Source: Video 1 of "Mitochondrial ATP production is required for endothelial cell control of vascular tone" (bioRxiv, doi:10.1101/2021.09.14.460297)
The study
The authors use arteries from rats and mice, opened and pinned flat with the endothelium facing up, and test whether ATP made by mitochondria matters for how endothelial cells influence artery contraction and relaxation.

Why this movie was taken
It is an example recording of artery width in one third-order mesenteric artery (female rat) while drugs are added to the perfusing solution. Endothelial cells are loaded with Cal-520/AM (grey; a calcium dye, used here to make the cells and artery edges visible). Left: raw fluorescence. Right: same images with VasoTracker edge tracking (magenta lines spanning the artery). Bottom: width converted to equivalent diameter (µm) against time; arrows and the label at top left mark drugs: PE (phenylephrine, α-adrenergic agonist), ACh (acetylcholine, 10 µM, muscarinic agonist), Oligo (oligomycin, 2.4 µM, mitochondrial ATP synthase inhibitor). Wide-field microscopy; field 832 × 832 µm; scale bar 100 µm; clock printed as h:min:s:ms, about 80 min in total.

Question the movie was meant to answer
Does artery diameter change after each drug is added, and if so in which direction, how fast and by how much?

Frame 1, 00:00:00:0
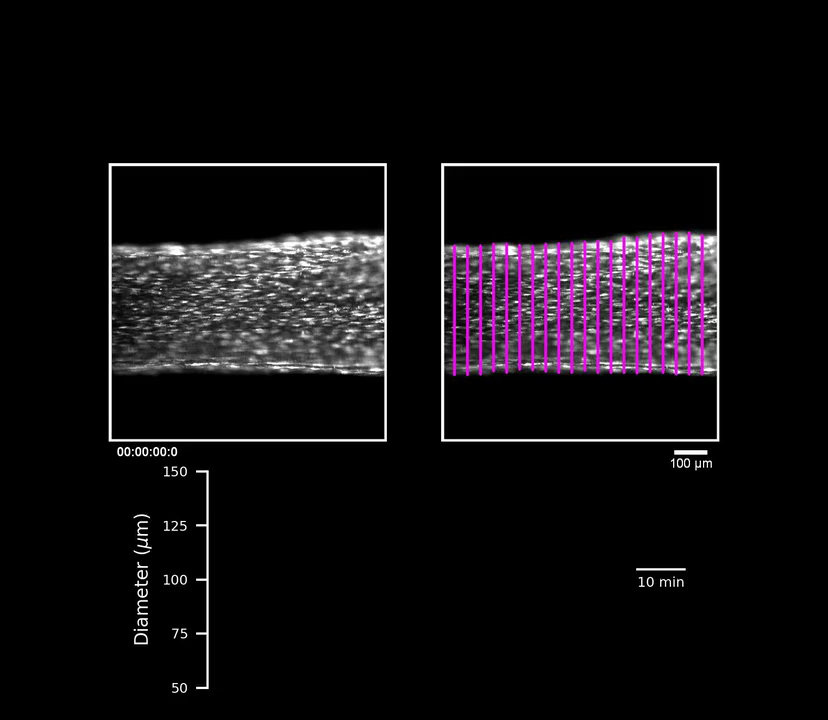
This small resistance artery has been slit open, so its endothelium faces up as a sheet over the smooth muscle that sets artery width. The endothelial cells carry Cal-520 and appear as bright, narrow profiles aligned along the vessel axis, the orientation that blood flow normally gives them. The muscle cells beneath cannot be made out; in arteries of this type they wrap around the circumference, so in the opened vessel their shortening should draw the two cut edges together.

From other work, phenylephrine acts on α1-adrenoceptors in the muscle, raising its calcium and driving myosin to contract. Acetylcholine instead acts on endothelial muscarinic receptors; the resulting endothelial calcium rise triggers nitric oxide release and hyperpolarization that spreads to the muscle, relaxing it. The experiment asks whether this control needs ATP from mitochondria, by blocking ATP synthase with oligomycin. The drug can reach both layers, so a change in width alone will not show which cell type was affected.

For now no drug is marked and the diameter trace is empty. The strip is roughly 390 µm across, equivalent to about 125 µm in diameter if width is treated as circumference, and it is some 8% wider toward its right end, so regional responses have to be judged against each region's own resting width. The muscle is probably at or near rest, but one frame cannot exclude some baseline tone.

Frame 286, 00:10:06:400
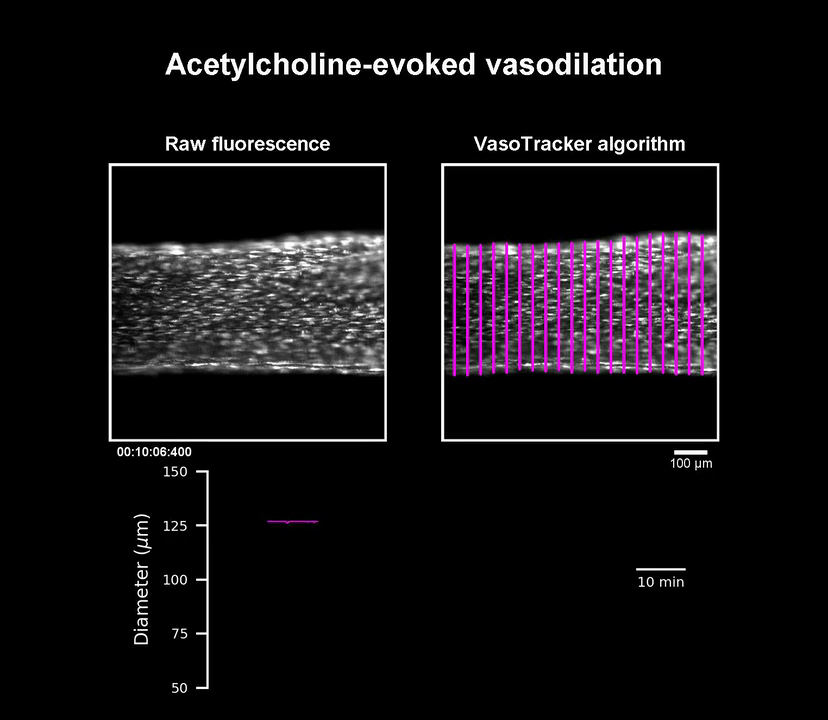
The artery holds its width through ten minutes with no drug marked: equivalent diameter stays flat at about 127 µm, slightly above my first estimate, and the cut edges do not draw together or spread. The muscle is therefore in a mechanical steady state, with no slow build-up of tone and no vasomotion, the rhythmic contraction that mesenteric arteries can show when their muscle cells' calcium oscillations synchronise. This fits muscle at rest with little myosin cycling, as expected in a pinned, unpressurised vessel lacking the pressure stretch that normally drives myogenic tone. Steady, low tone would look the same; only a later widening beyond this baseline would reveal it.

The endothelium is not silent. On average about one cell in the central sheet brightens clearly at each sampled moment and has usually dimmed again by the next, some 8 s later, while matching dimmings are almost absent. These are most likely spontaneous calcium signals; in rat mesenteric endothelium such events come mainly from IP3-driven store release (PMC6341391). They are too sparse to change the muscle visibly. The cells otherwise keep their alignment, so the sheet is neither peeling off nor overloaded with calcium. This stability makes any sustained change after a drug hard to attribute to drift.

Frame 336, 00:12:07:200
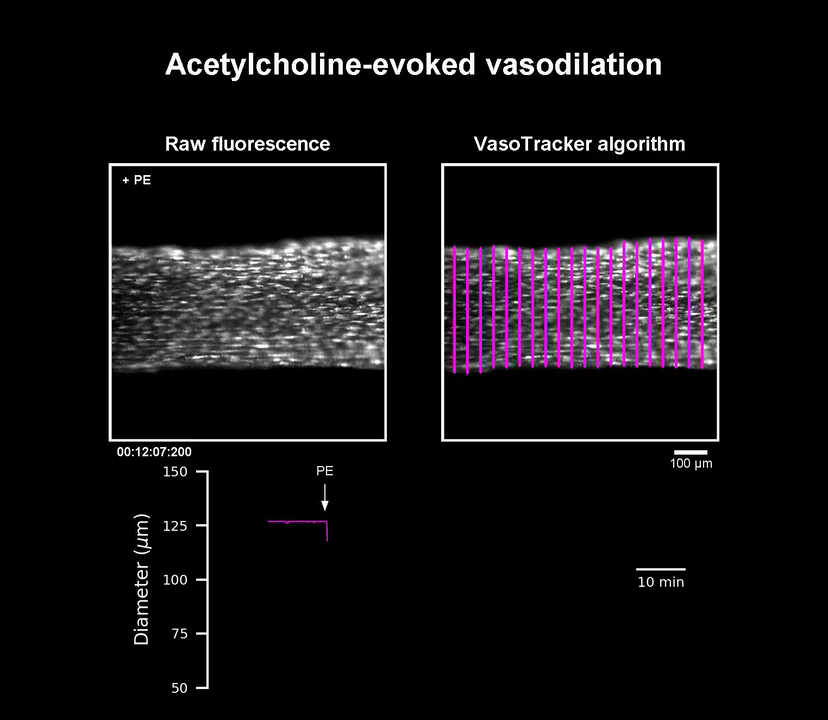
The smooth muscle has begun to contract to phenylephrine, and quickly. Equivalent diameter stays near 127 µm until at least 11:44, then drops almost vertically to about 118 µm by 12:07, roughly a 7% narrowing with no plateau yet. Both cut edges move inward, as expected if circumferential muscle is shortening. An onset within seconds fits α1-receptors coupling through Gq and IP3 to calcium release from muscle stores, with calcium entry and myosin light-chain phosphorylation following; none of these steps is visible here.

The narrowing is uneven, smallest toward the left end of the strip. Pins may hold that part, or the drug may have reached its muscle later.

The endothelial sheet is being carried along passively: its cells crowd across the vessel and line up in tighter lengthwise rows, especially near the lower edge. Local Cal-520 brightening there could reflect this crowding or a focus shift, so it does not establish an endothelial calcium rise.

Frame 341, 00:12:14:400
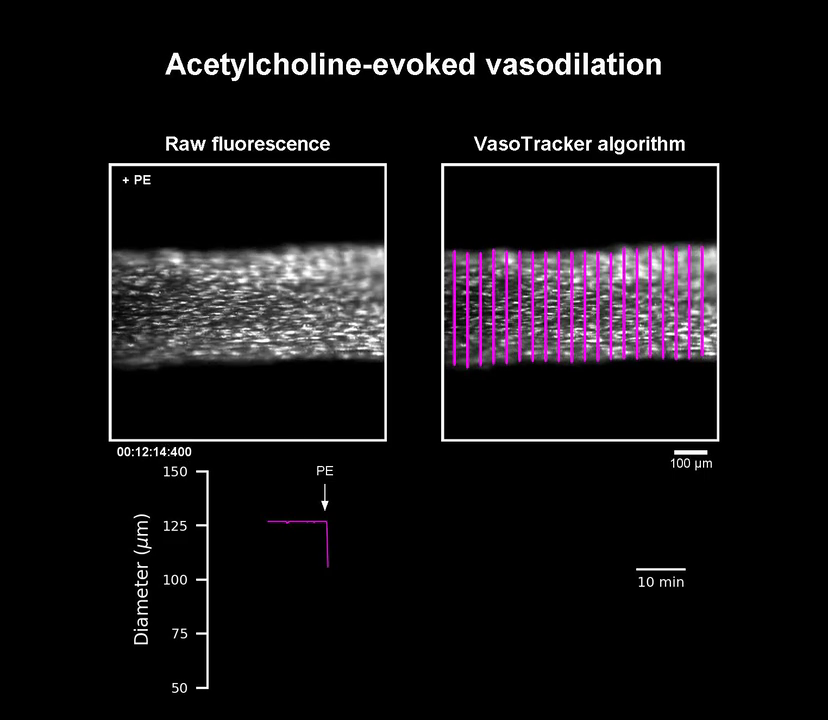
The smooth muscle is still shortening fast under phenylephrine. Equivalent diameter falls from about 118 to 106 µm in 7 s, around 1.7 µm per second, and is now some 17% below baseline with no bend towards a plateau. Both cut edges keep moving inward, so myosin is probably still cycling rapidly on high muscle calcium and has not settled into sustained tone.

The shortening is graded along the strip. Measured against its own resting width, the right end has narrowed most, by about 21%, the middle by 17% and the left by only 13%. The strip looks more even because the right end started wider. The left keeps lagging, so pin restraint there and later drug arrival both remain possible.

The endothelial cells are packed into less circumference. Along the upper margin, mostly toward the right, they blur into a bright haze, probably because the contracting wall thickens or curls out of focus. Curling could slightly exaggerate the measured narrowing, and the haze cannot be read as an endothelial calcium rise.

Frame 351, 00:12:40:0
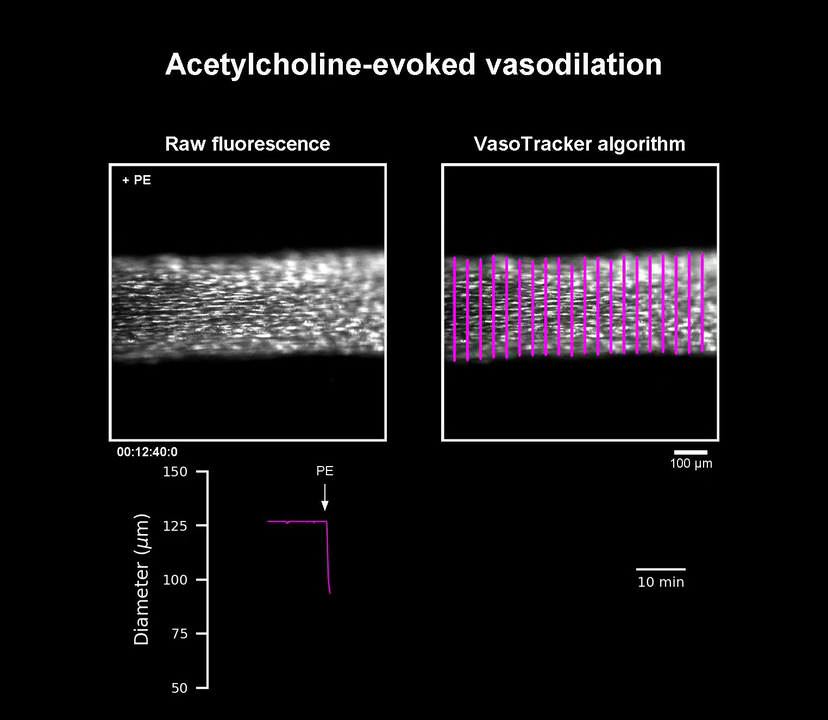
The smooth muscle is still shortening under phenylephrine, but it is passing from the fast phase to a slower one. Equivalent diameter falls from about 106 to 98 µm in the first 9 s, then only to about 94 µm over the next 17 s, a drop from roughly 0.9 to 0.25 µm per second. The artery is now about 26% below baseline and has not reached a plateau. Probably the initial store-released calcium is waning while calcium entry and calcium sensitization sustain contraction. Equally, shortened muscle generates less force while the compressed wall resists more; width cannot separate these.

The gradient along the strip persists: the right end is about 30% below its own resting width, the middle 27% and the left 22%. Because the left still trails half a minute into a fast response, mechanical restraint there is becoming likelier than late activation.

The endothelial cells in the middle and left now form thin, nearly continuous lengthwise rows. In other constricted arteries the internal elastic lamina buckles into lengthwise folds carrying the endothelium; that is probably starting here.

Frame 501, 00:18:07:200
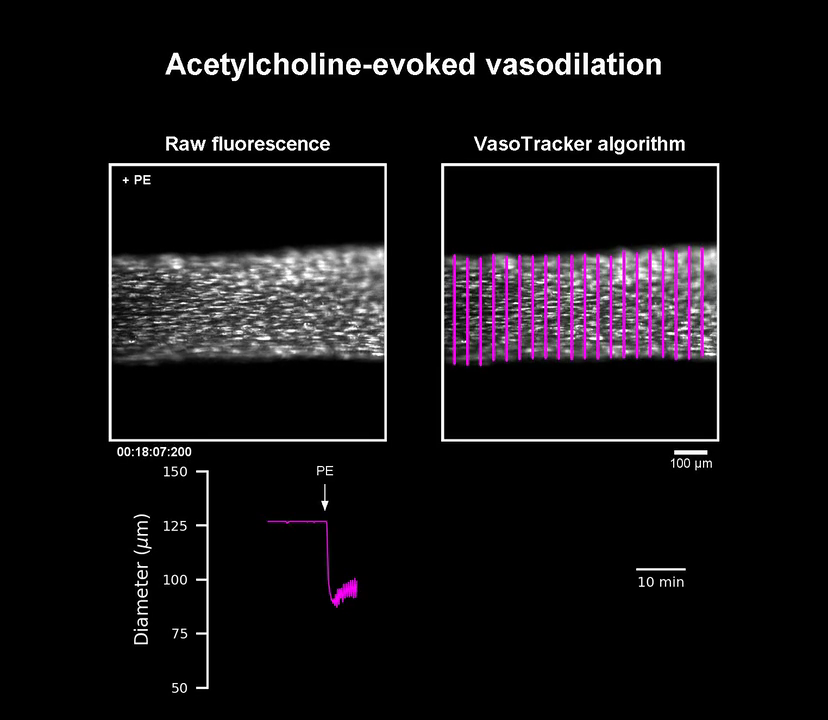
The smooth muscle has reached its strongest contraction and then passed into vasomotion, the rhythm absent at rest. Equivalent diameter bottoms near 88 µm, about 30% below baseline, within roughly two minutes of the drop. It then begins to oscillate, with swings growing to about 8 µm around a mean that drifts up to roughly 96 µm. Each cycle seems to last about half a minute. Since the whole strip changes width together, many muscle cells must be contracting in phase, probably because gap junctions synchronise their calcium release and voltage-gated entry.

The rising mean shows partial loss of tone with phenylephrine still marked. Endothelial feedback through nitric oxide or hyperpolarization could explain it, as could receptor desensitization; width cannot tell. Acetylcholine's effect must now be judged against this moving baseline.

The left end still narrows least after six minutes, favouring mechanical restraint over late activation. As the wall widens, the endothelial cells move apart across the vessel, so their crowding is passive and at least partly reversible; a refocus near 15 minutes also makes them look crisper and more separate.

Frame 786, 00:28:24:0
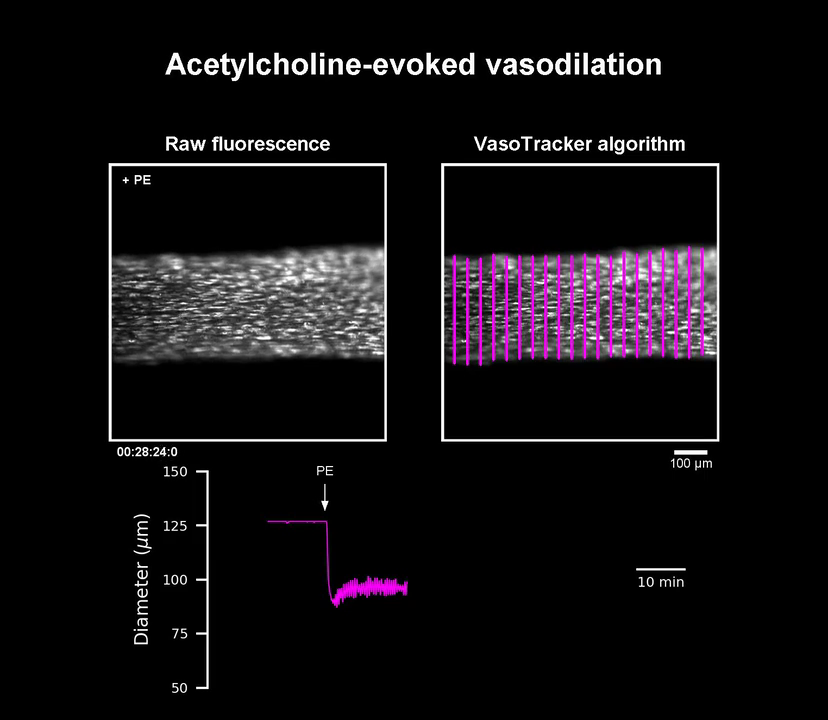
The smooth muscle has settled into a sustained, oscillating contraction. The partial loss of tone I noted stops: mean equivalent diameter levels off near 96-97 µm, about 24% below rest, and holds for these ten minutes. Progressive receptor desensitization or muscle run-down therefore becomes less likely. More probably, contractile drive from phenylephrine has come into balance with relaxing influences, which may include endothelial feedback. Holding this tone takes continuous ATP for myosin cycling and calcium pumping, so supply is evidently adequate before oligomycin.

Vasomotion continues throughout, waxing and waning. Swings reach about 9 µm near 20 minutes, mostly stay at 6-8 µm afterwards, shrink to about 3 µm near 27 minutes and recover to 6-7 µm. This recovery argues against a rhythm that is simply running down. The muscle cells may be drifting in and out of phase, or their calcium oscillations may vary in strength; average width cannot tell which.

The endothelial sheet stays aligned and intact. With the mean now steady, my caution about a moving baseline eases: a dilation to acetylcholine should stand out if it clearly exceeds the roughly 101 µm vasomotion peaks.

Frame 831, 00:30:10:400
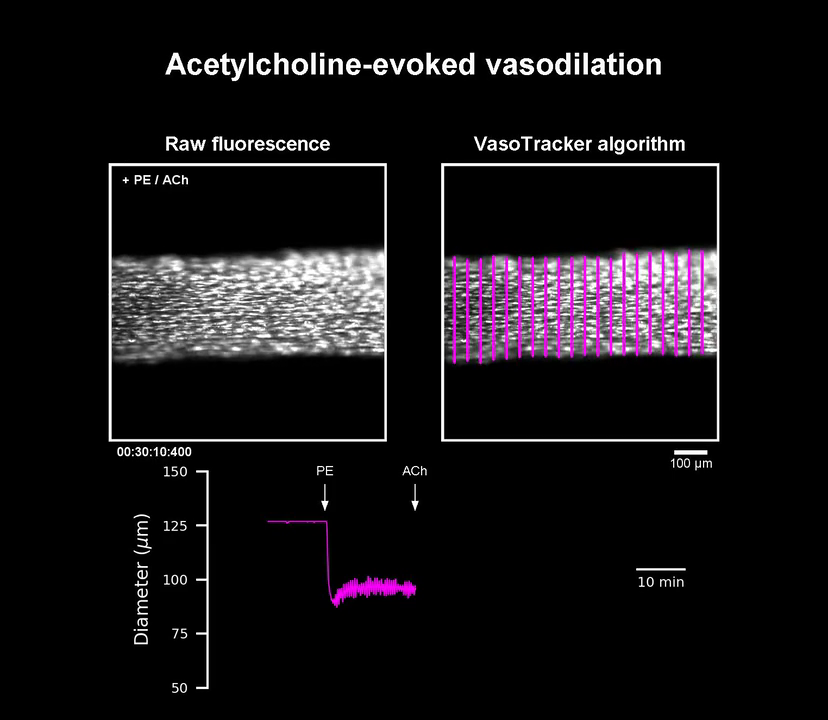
The endothelium has begun to respond to acetylcholine before the muscle visibly relaxes. Between 29:58 and 30:10, as the drug is marked, Cal-520 brightens by about 40% over the whole sheet. The fractional rise is similar along the strip, so nearly every part of the endothelium joins in within about 12 s, although the right side looks brightest because it started brighter. Width is the same as 12 s earlier, so crowding, which explained earlier brightening, cannot account for this, and a slight blur would only spread light without adding it. It most likely reports a widespread rise in endothelial calcium, probably IP3-driven release from the endoplasmic reticulum after muscarinic receptor activation, joined by calcium entry.

The muscle still holds its tone: equivalent diameter remains near 96 µm and oscillates within its earlier range, below the 101 µm peaks. Calcium has therefore risen before any measurable dilation, the order expected if endothelial nitric oxide or hyperpolarization must next reach the muscle, lower its calcium and let myosin detach. Neither signal is visible here, and whether dilation follows remains to be seen.

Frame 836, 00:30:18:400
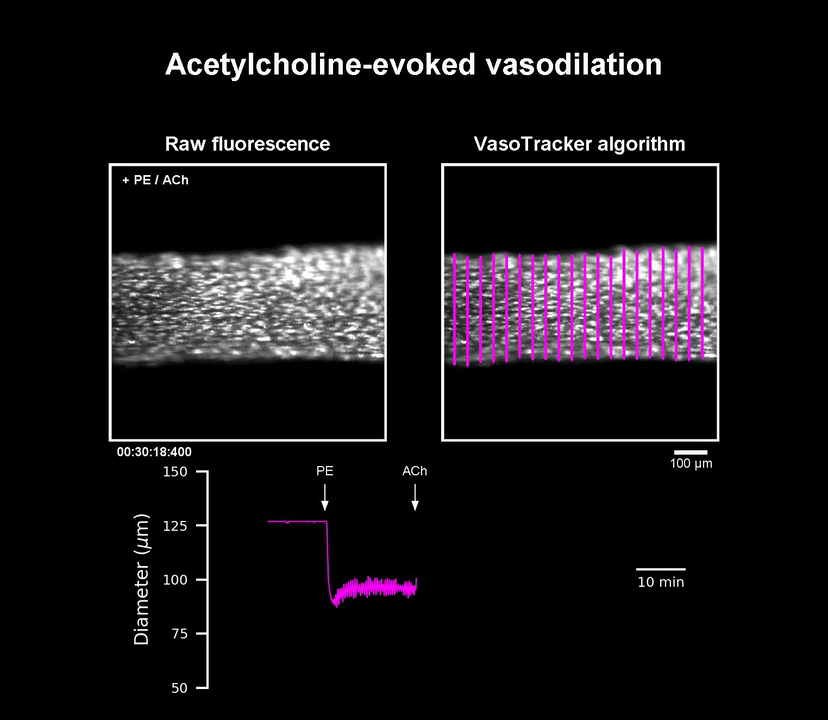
The smooth muscle appears to be starting to relax, seconds after the endothelial calcium signal. Equivalent diameter rises from about 96 to just over 100 µm in 8 s, roughly 0.5 µm per second, as both cut edges move outward. This only matches the tallest earlier vasomotion peaks, and an upswing of that rhythm could be about as fast, so dilation is likely but not yet proven. It does exceed the smaller swings of the last few minutes. Widening is greatest at the right end, where the muscle may be relaxing first or be less restrained.

If this is relaxation, nitric oxide or hyperpolarization from the endothelium is probably lowering muscle calcium, letting myosin be dephosphorylated and the stretched wall recoil.

The endothelial rows loosen into shorter, separate profiles as the wall spreads. Cal-520 stays bright, especially toward the upper right, but streaks in the middle and left look less intense. Spreading, defocus or calcium falling from its initial peak could each explain that.

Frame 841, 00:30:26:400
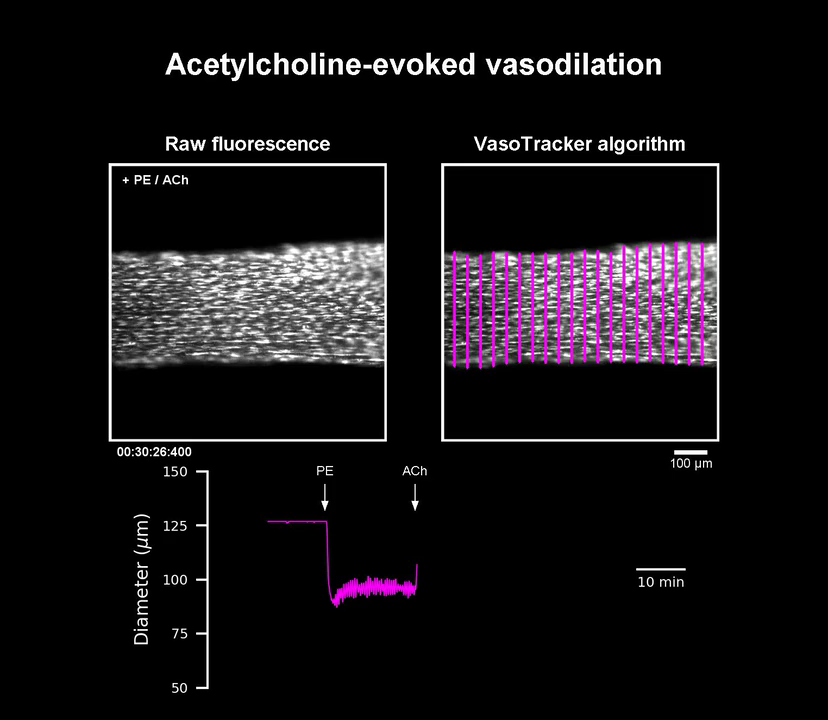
The smooth muscle is now clearly relaxing, which settles the doubt in my last note: equivalent diameter climbs from about 100 to 107 µm in 8 s, well beyond the 101 µm vasomotion peaks. The rate has risen from roughly 0.5 to 0.8 µm per second with no sign of a plateau, and about a third of the phenylephrine-induced narrowing has been reversed while phenylephrine is still present. The acceleration suggests that relaxing signals from the endothelium are still gaining ground, probably as muscle calcium falls and myosin phosphatase outpaces its kinase. Nitric oxide and hyperpolarization cannot be separated here.

The whole strip widens, still most at the right end, so muscle along its length is relaxing, though restraint or drug arrival may differ.

The endothelial cells reappear as crisp, bright profiles in the middle and left. The dimming I noted there was therefore probably mostly defocus, and endothelial calcium may remain raised, although sharper focus also makes Cal-520 look brighter.

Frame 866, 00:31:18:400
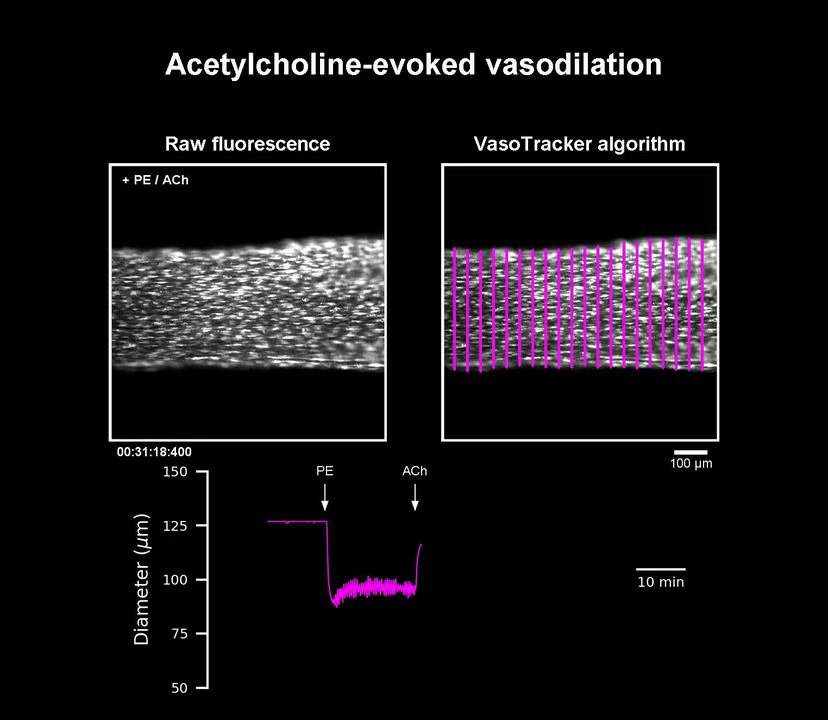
The smooth muscle keeps relaxing, but the response is now slowing towards a plateau. Equivalent diameter rises from about 107 to 112 µm in the first 16 s, then only to about 116 µm over the next 36 s, ending below 0.1 µm per second. Roughly two thirds of the phenylephrine narrowing is reversed, although the artery remains about 8% below rest. Remaining α1-adrenergic drive may be opposing the endothelial signals. Alternatively, slow wall recoil may be limiting the last stretch.

Vasomotion is absent from the rise, which is smooth for longer than one of its half-minute cycles. Endothelium-dependent hyperpolarization could close voltage-gated calcium channels and silence the muscle oscillator, but nitric oxide can also suppress vasomotion.

The right end widens most and the left least, but each region is now 7-9% below its own resting width. The right end's early lead thus needs no earlier relaxation: it had narrowed most and had furthest to return. Endothelial cells spread apart in an intact sheet; Cal-520 dims slightly, as spreading alone would do, and its total over the sheet stays about a third above the level before acetylcholine. Endothelial calcium is therefore probably still raised.

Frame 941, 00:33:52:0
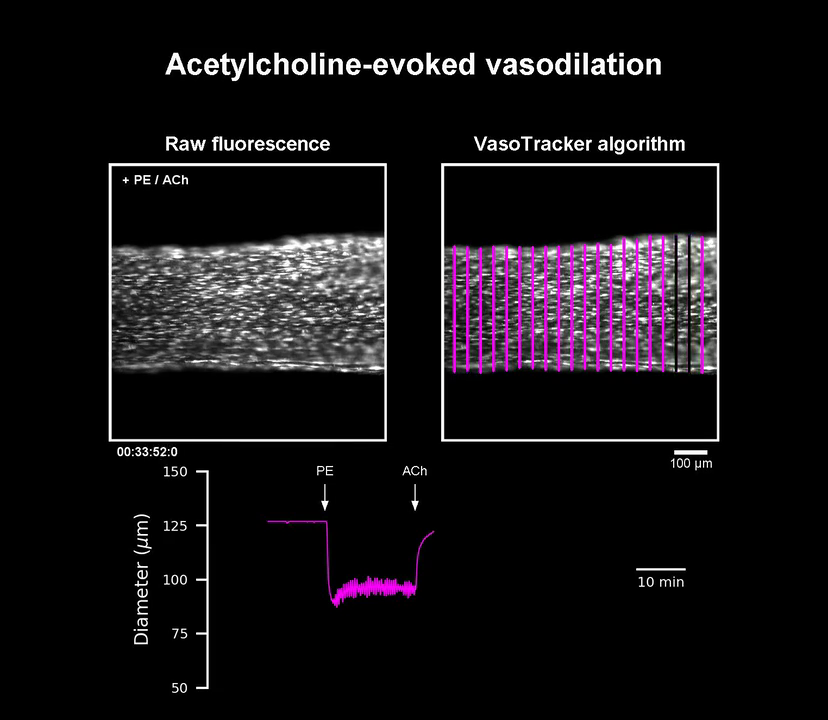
The smooth muscle is still relaxing, now as a slow creep. Equivalent diameter rises from about 116 to 119 µm in the first half minute, then only to about 122 µm over the next two minutes, roughly 0.03 µm per second. About 85% of the tone held just before acetylcholine has gone, with phenylephrine still marked, and the artery sits about 4% below rest. Because widening continues past 116 µm, a fixed residual α1-adrenergic tone did not stop it there. Slow cross-bridge detachment or viscous wall recoil probably sets this late pace, though tone may also be fading gradually.

Vasomotion stays absent for about five of its former cycles, so the muscle's synchronised rhythm has been lost, not merely hidden by the fast dilation.

The endothelium's initial calcium rise appears to be subsiding into discrete signals. Cal-520 fades by about 12% over the sheet while the wall widens only about 4%, faster than the slow fading before acetylcholine, so calcium has probably fallen from its peak. Even so, about eight cells in the central sheet flash clearly at each sampled moment, several times as many as at rest. Continuing asynchronous signals like these could keep driving the muscle's relaxation. The sheet spreads with the wall and remains intact.

